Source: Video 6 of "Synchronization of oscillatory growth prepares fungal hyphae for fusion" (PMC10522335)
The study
The authors film living hyphae of the nematode-trapping fungus Arthrobotrys flagrans on thin low-nutrient agar by confocal microscopy (63x oil objective). They follow fluorescently tagged signalling and growth proteins in hyphae growing alone and in pairs approaching each other to fuse, and compare the filming with a mathematical model.

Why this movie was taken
It follows MakB, a MAP kinase involved in communication between fusing hyphae, in a single hypha without neighbouring hyphae. MakB is tagged with mCherry; the exact strain is not stated for this movie. There is one panel, in inverted grayscale, so darker means more mCherry signal. No separate marker for nuclei or membrane is shown. The hyphal tip points right. The printed clock runs from 00:00 to 09:45 (read as min:s). Scale bar 5 µm. After a title card the picture is shown large; by the end it is smaller, on a black background, which is a display change.

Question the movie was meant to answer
Where is MakB in a hypha growing alone, and does its distribution or intensity change over time?

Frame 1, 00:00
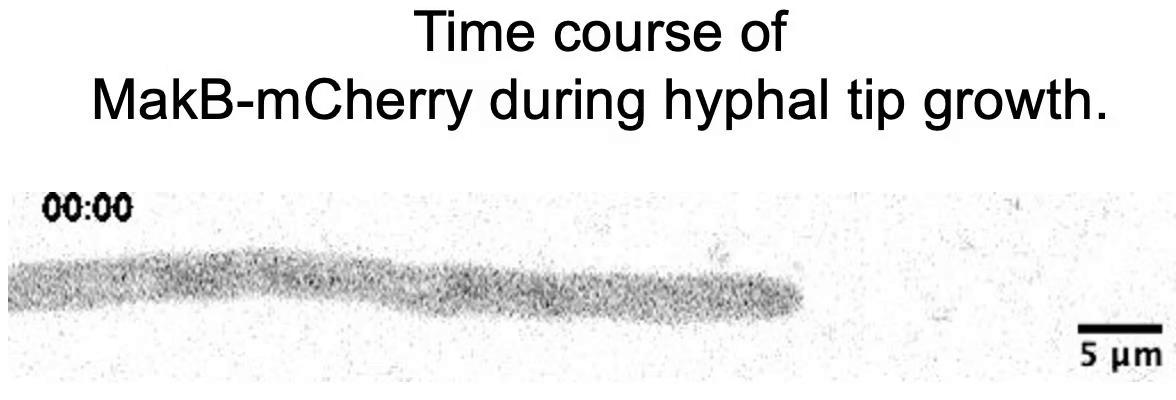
A vegetative hypha of *Arthrobotrys flagrans* is a tube of cytoplasm that extends at its apex, where secretory vesicles deliver membrane and wall-building enzymes. MakB is a MAP kinase, the last member of a phosphorylation cascade that carries signals to targets in the cytoplasm and nucleus. In *Neurospora*, the related kinase MAK-2 is recruited in pulses to the tips of cells approaching each other to fuse, alternating with the protein SOFT, so that partners seem to take turns sending and receiving. This hypha has no partner, so the movie asks whether MakB still gathers at the tip or fluctuates there when no neighbour is answering.

At the start, MakB-mCherry fills the roughly 3 µm wide hypha right up to its rounded apex, as expected of a largely soluble cytoplasmic kinase. The apex carries no distinct cap or spot, so no strong tip recruitment is visible at this moment. Behind it, MakB is moderately enriched in a few diffuse patches spanning much of the hyphal width. These are probably nuclei, where such kinases often act, but without a nuclear marker that remains a guess. One frame cannot show growth or oscillation; those need the following time points.

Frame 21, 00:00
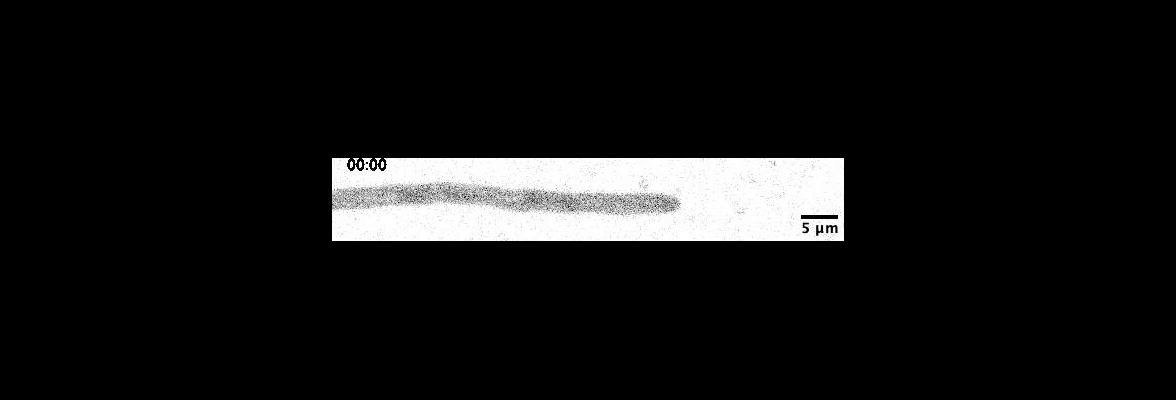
The hypha has not changed, because the clock still reads 00:00: this is the same moment shown smaller, so the shift in apparent size is not growth or retraction. Measured against the scale bar, about 48 µm of hypha is still in view behind the apex, and MakB keeps the same diffuse patches in the subapical cytoplasm.

MakB-mCherry still fills the cytoplasm right up to the apex. The last micrometre or two may be slightly denser along the hyphal axis, but the difference is close to the pixel noise, so it does not establish recruitment to the tip. A weak apical pool could be real, or could simply reflect how much cytoplasm lies in the optical section. If MakB is actively held at the tip, that enrichment should move forward with the apex as the hypha extends. This frame therefore serves only as the baseline for judging growth and any pulsing.

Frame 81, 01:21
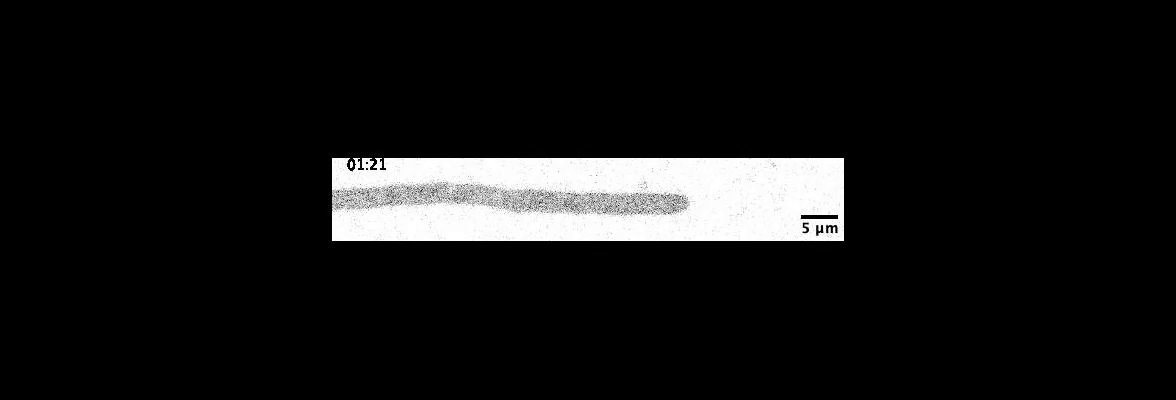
The hypha is growing and speeding up: its apex advances about 1.2 µm in 81 s, from roughly 0.8 µm/min early on to about 1.1 µm/min by 01:21, while the bends behind it stay in place. New wall and membrane are therefore being added at the tip, presumably by vesicle delivery, and the older tube is not being pushed forward. Whether the faster pace is a pulse or a lasting change cannot be told from one rise.

MakB-mCherry fills the newly formed tip as cytoplasm moves in. The faint apical excess suspected at 00:00 falls to less than about 10% over the shaft between roughly 00:20 and 01:10, so any apical pool is weak and variable. A discrete cap does not form.

Farther back, the MakB-rich patches lose contrast within about 40 s and the kinase looks more even. Bleaching could dim the whole hypha but should not by itself flatten the patches. If they are nuclei, MakB may be leaving them, or they may be drifting out of focus. Small pale gaps that come and go there may be organelles excluding MakB, but they are close to the noise.

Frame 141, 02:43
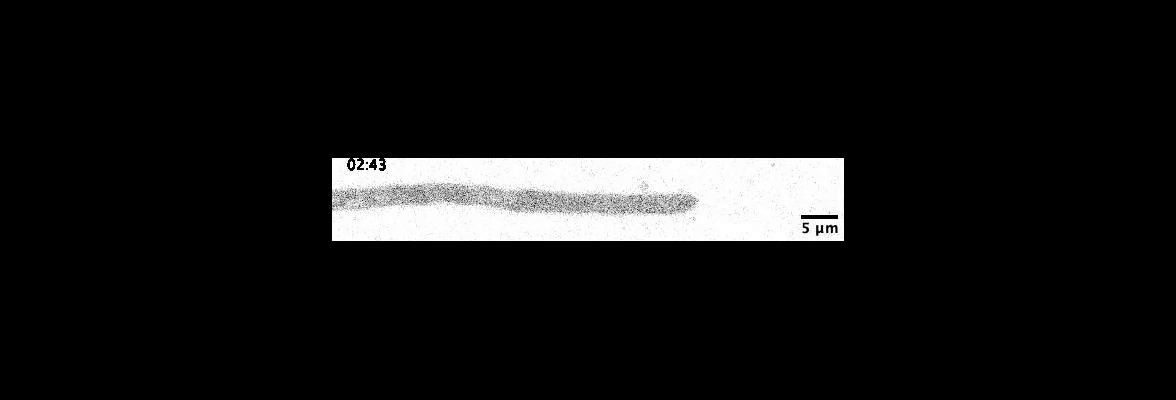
MakB gathers into discrete compartments behind the tip and then disperses again, all within about 80 s. From the even distribution at 01:21, MakB-mCherry begins to concentrate by 01:35. It is clearest from 01:48 to 02:16, in about four patches some 16 to 35 µm behind the apex, then fades through 02:29 and is nearly even again by 02:43.

The patches rise and fall roughly together and stay within about 1 µm of their places. If they are nuclei, as I still suspect, a shared signal may be shifting the balance of MakB import, export or retention. The recovery shows that the earlier loss of contrast was reversible, so it was not bleaching. A brief focus shift is less likely because the hyphal outline stays similarly sharp. One full rise and fall suggests a cycle, but repeats are needed.

Extension slows as MakB gathers, from about 1.1 µm/min at 01:21 to about 0.6 µm/min around 02:02, then recovers to 0.9 µm/min by 02:43 as MakB disperses. The tip may therefore be paused by the same signal that sends MakB to the compartments, or both may follow a common trigger. The apex, slightly more tapered by 02:43, carries only a faint MakB excess while the patches are full, not a clear cap.

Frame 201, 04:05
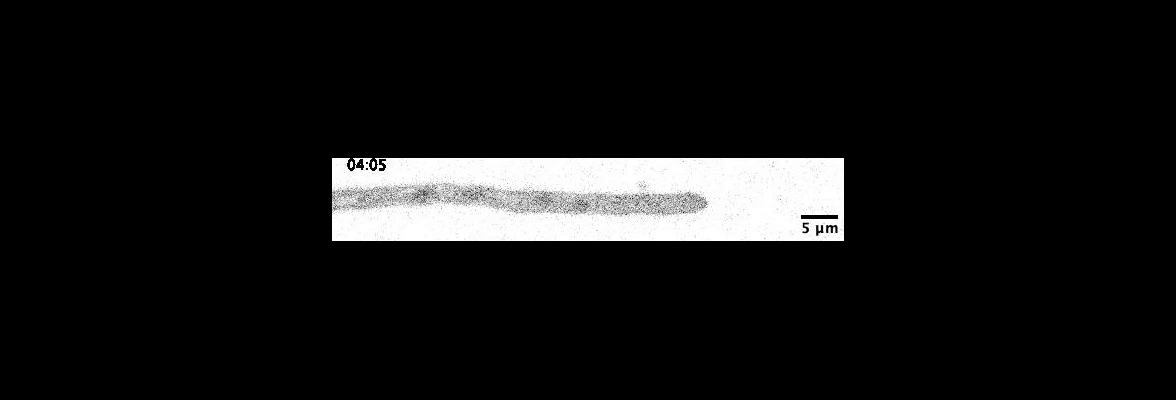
MakB returns to its subapical compartments after more than a minute of near-even distribution, supporting a cycle rather than a single excursion. The kinase stays almost uniform from 02:43 to 03:51, then by 04:05 it is concentrated in about four patches roughly 17 to 39 µm behind the apex. Allowing for tip growth, these lie close to the previous patches, so MakB probably re-enters or is retained in the same structures. The compact 1.5 to 2 µm spots fit nuclei better than the earlier diffuse ones did. In a companion movie of another lone hypha, SofT is locally depleted where MakB gathers, and its *Neurospora* homologue SO is absent from nuclei, whereas MAK-2 enters them (PMC4238974). That supports nuclei, though no nuclear marker is present here.

The rise begins about 2.4 min after the last one, and the patches appear together within about 14 s, which suggests a shared trigger.

The hypha extends about 1.5 µm and accelerates while MakB is dispersed, from about 0.9 µm/min at 02:43 to nearly 1.2 µm/min at 03:51, and begins to slow as the patches fill. Fast growth thus again comes just before gathering. The apex is rounded again, so the taper was transient or noise, and it carries no MakB cap.

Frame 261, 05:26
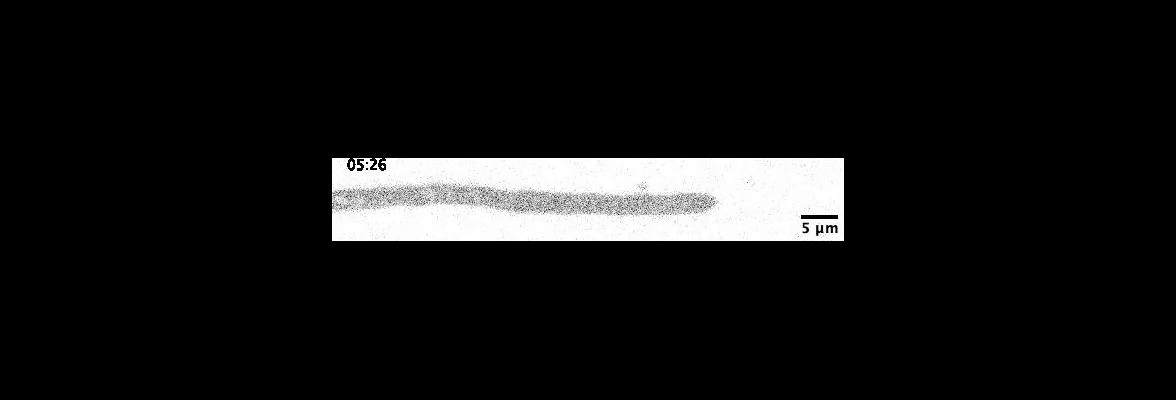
MakB completes a second round of gathering and dispersal. MakB-mCherry stays concentrated in about four subapical compartments through 04:32, weakens by 04:46, and is nearly even from 04:59 to 05:26. This round centres on about 04:20, some 2.3 min after the one centred near 02:04, which strengthens the case for a cycle, though two peaks do not fix its period.

While visible, the compartments shift by 1 to 2 µm: the rearmost moves away from the apex and the two ahead of it toward it. That suits separate mobile organelles, probably nuclei, better than stage drift. Their shared fading within about half a minute, while the hyphal outline stays similar, favours coordinated release of MakB, perhaps through nuclear export or loss of a retaining partner, over a focus change.

The apex advances only about 1.0 µm because extension slows to about 0.6 µm/min around 04:32, at the end of the full state, and recovers to about 0.95 µm/min by 04:59 as the compartments empty. This is the second slowdown to coincide with gathering, so growth and MakB location appear to share one rhythm. A faint apical excess of MakB fades by 05:26, so the kinase leaving the compartments does not build up at the tip.

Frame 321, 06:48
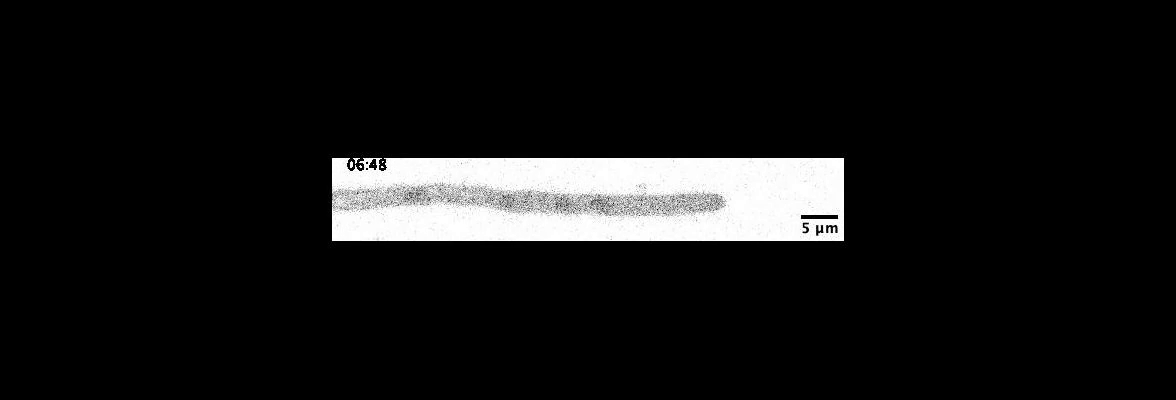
MakB begins a third round of gathering, so its redistribution now looks like a repeating cycle even in a hypha without a partner. MakB-mCherry stays nearly even through 06:07, hints at patches by 06:21, is clear by 06:28, and by 06:48 is concentrated in about four compartments roughly 16 to 42 µm behind the apex. Clear onsets near 01:35, 04:00 and 06:27 give a period of about 2.4 min. Such regularity argues against chance focus drift and suggests an internal oscillator, probably delayed feedback in the MAP kinase pathway that drives nuclear import or retention, if these are nuclei.

Rounded pale gaps in the older hypha, clear at 06:14 and 06:35, coexist with the MakB-rich compartments. They are therefore different structures, probably vacuoles, and no longer just noise.

The apex advances about 1.35 µm in a pulse: extension rises to about 1.2 µm/min near 06:07, while MakB is still dispersed, then falls to about 0.6 µm/min by 06:48 as the compartments fill. For the third time, the fastest growth precedes gathering and the slowest accompanies it. Pulsed vesicle delivery at the tip could explain this, with MakB either responding to the pulse or helping to end it. Any apical MakB excess stays faint.

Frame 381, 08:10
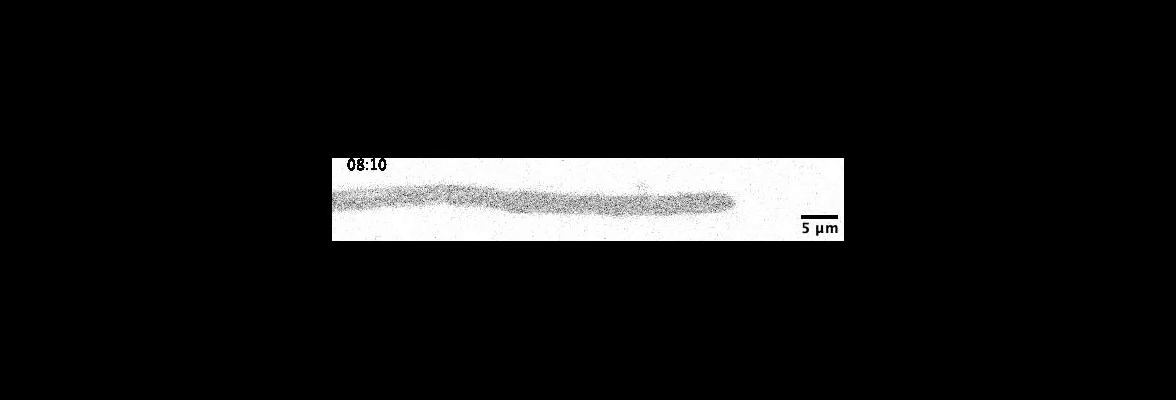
MakB leaves its compartments for a third time since gathering began, completing another cycle in this partnerless hypha. MakB-mCherry is still concentrated in them at 07:02, weakens at 07:15, leaves only traces by 07:29, and is nearly even from 07:43 to 08:10, apart from a faint trace that may linger in the rearmost compartment until about 07:50. The three rounds centre near 02:04, 04:22 and 06:47, a period of 2.3 to 2.4 min.

The rear patch fades in place while the one ahead of it may creep forward by up to 1 µm, so their loss is not explained by all of them drifting together. If they are nuclei, export probably overtakes import, or a nuclear anchor lets go, perhaps as negative feedback shuts the MAP kinase cascade down. An oscillator running without a reply could keep the hypha ready to signal to a partner, though that is a guess.

The apex advances about 1.2 µm and speeds up as MakB disperses, from about 0.6 µm/min at 07:02 to about 1.1 µm/min by 07:43 to 08:10. Growth therefore resumes as the kinase leaves the compartments, and no clear MakB cap replaces the lost patches. If the rhythm holds, the next gathering should centre near 09:05 to 09:10.

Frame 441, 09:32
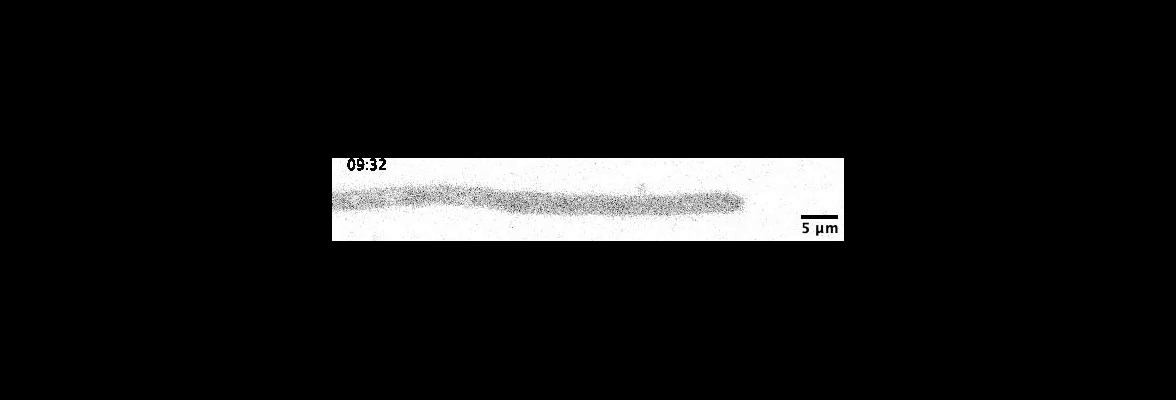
MakB completes most of a fourth round of gathering and dispersal, so the hypha keeps its rhythm without a partner. MakB-mCherry is nearly even until 08:37, begins to concentrate by 08:44, and is gathered in about four compartments roughly 17 to 44 µm behind the apex from 08:51 to 09:11. They weaken by 09:18, leaving only traces by 09:32.

This round centres on about 09:06, as predicted and 2.3 min after the last. The spacing of the four rounds varies by only about 10 s, so the rhythm is regular, as expected of a feedback oscillator rather than of random excursions. The rear compartment refills and empties in place, which suits a lasting structure, probably a nucleus, exchanging MakB with the cytoplasm.

The apex advances about 1.3 µm, again unevenly: extension reaches about 1.2 µm/min near 08:23, before MakB gathers, and drops to about 0.7 µm/min at 09:04 and slightly lower by 09:32. The slow phase thus begins with gathering, as in the earlier rounds. A slight extra MakB density at the apex overlaps with the full compartments, which gives no support for tip–nucleus alternation. Pale gaps, probably vacuoles, reappear in the older hypha around 09:18 to 09:25.

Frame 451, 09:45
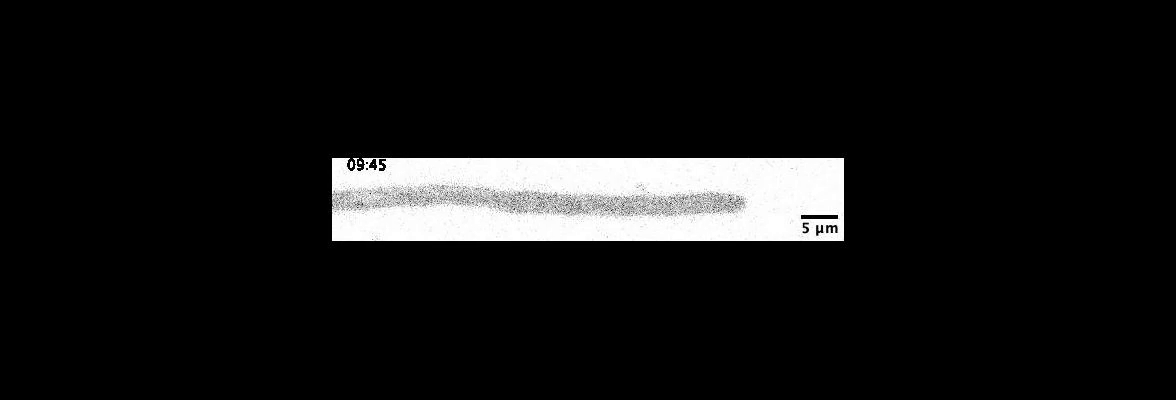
MakB finishes leaving its compartments: the traces still present at 09:32 are lost by 09:45, and the kinase is again nearly even in the cytoplasm, completing the fourth dispersal. The apex gains only about 0.2 µm in these 13 s, too short a step to say whether extension has begun to recover, and it shows no MakB cap. A pale gap in the older hypha is clearest at 09:38 and weaker at 09:45, as expected if a vacuole moves or changes shape within the optical section.

Over the whole movie, this lone hypha extends roughly 9 µm while MakB gathers and disperses four times, every 2.3 to 2.4 min. Extension pulses at the same period, fastest shortly before each gathering and slowest during it. Neither rhythm needs a partner's reply. Lone *Neurospora* germlings also show a cell-autonomous rhythm, in the fusion protein EOP-1, although MAK-2 and SO do not join it at the tip without a partner (PMC13075794). In fusing hyphae, a partner could perhaps synchronise such an oscillator and direct MakB to the tip, but this movie cannot test that. Identifying the compartments as nuclei remains probable, pending a nuclear marker.

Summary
This hypha grows by adding wall and membrane at its apex, while MakB, a MAP kinase, cycles between an even cytoplasmic distribution and discrete compartments behind the tip. The compartments are probably nuclei: they are compact, about 1.5 to 2 µm across, and refill cycle after cycle. In a companion movie of another lone hypha, SofT is locally depleted at the MakB-rich spots, and its *Neurospora* homologue is absent from nuclei (PMC4238974). Faint patches at 00:00 are lost by 01:21. MakB then gathers in about four compartments, in rounds centred near 02:04, 04:22, 06:47 and 09:06, and is nearly even again by 02:43, 05:26, 07:43 and 09:45. The period is therefore 2.3 to 2.4 min and quite regular. Each recovery of the patches rules out bleaching as the cause of their loss, and their joint timing, with a steady hyphal outline, makes focus drift unlikely. Delayed negative feedback in the MAP kinase cascade, acting on nuclear import, export or retention, could drive the rhythm, but that is a guess. The apex advances about 9 µm in 9 min 45 s, averaging 0.9 µm/min, but in pulses of the same period: extension reaches 1.1 to 1.2 µm/min shortly before each gathering and falls to about 0.6 µm/min during it.

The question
In a hypha growing alone, MakB fills the cytoplasm up to the apex and repeatedly concentrates in subapical compartments, so its distribution clearly changes over time. The gathered state is clearest at 01:48 to 02:16, 04:05 to 04:32, 06:35 to 07:02 and 08:51 to 09:11. The dispersed state shows at 01:21, 05:26, 08:10 and 09:45. Overall MakB intensity drifts down by about 10 to 15%, probably by bleaching, and varies only about 2% with the cycle, so the kinase is mainly redistributed rather than made and destroyed. No single frame shows a clear cap at the tip. Averaged over many frames, the last 2 µm of the apex is about 10 to 20% richer in MakB than the shaft, and slightly richer when the compartments are full, so a weak apical pool is likely but alternation between tip and compartments is not supported. Naming the compartments as nuclei needs a nuclear marker.

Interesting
1. The compartments fill and empty roughly together over more than 20 µm, with no consistent order along the hypha. A signal shared through the cytoplasm could coordinate them. I am fairly confident of the synchrony but not of its cause. Faster imaging with a nuclear marker could reveal a travelling wave, and blocking nuclear export or the upstream kinase would test the mechanism.

2. The front compartment stays about 16 to 17 µm behind the apex, advancing about 5.5 µm between the first and last rounds, and the two behind it also move forward. The rearmost instead slips back by about 2 µm, so it falls from about 35 to 44 µm behind the tip. Nuclei near the tip may be carried forward while an older one is left. Confidence is moderate, since tracks are faint between rounds. Tracking a tagged histone, with and without microtubule disruption, would test this.

3. Growth and MakB location share one rhythm. All four gatherings coincide with slow extension, and a companion movie of a lone hypha shows the same relation, with SofT also enriched at the tip when MakB gathers. Confidence is fairly high for the coupling, although each pulse shifts the tip by only about 0.1 µm from a smooth course. The movie cannot tell whether MakB ends the growth pulse, responds to it, or shares an upstream clock such as pulsed secretion. Tracking the apex every second in wild-type and *makB* mutant hyphae would separate these.

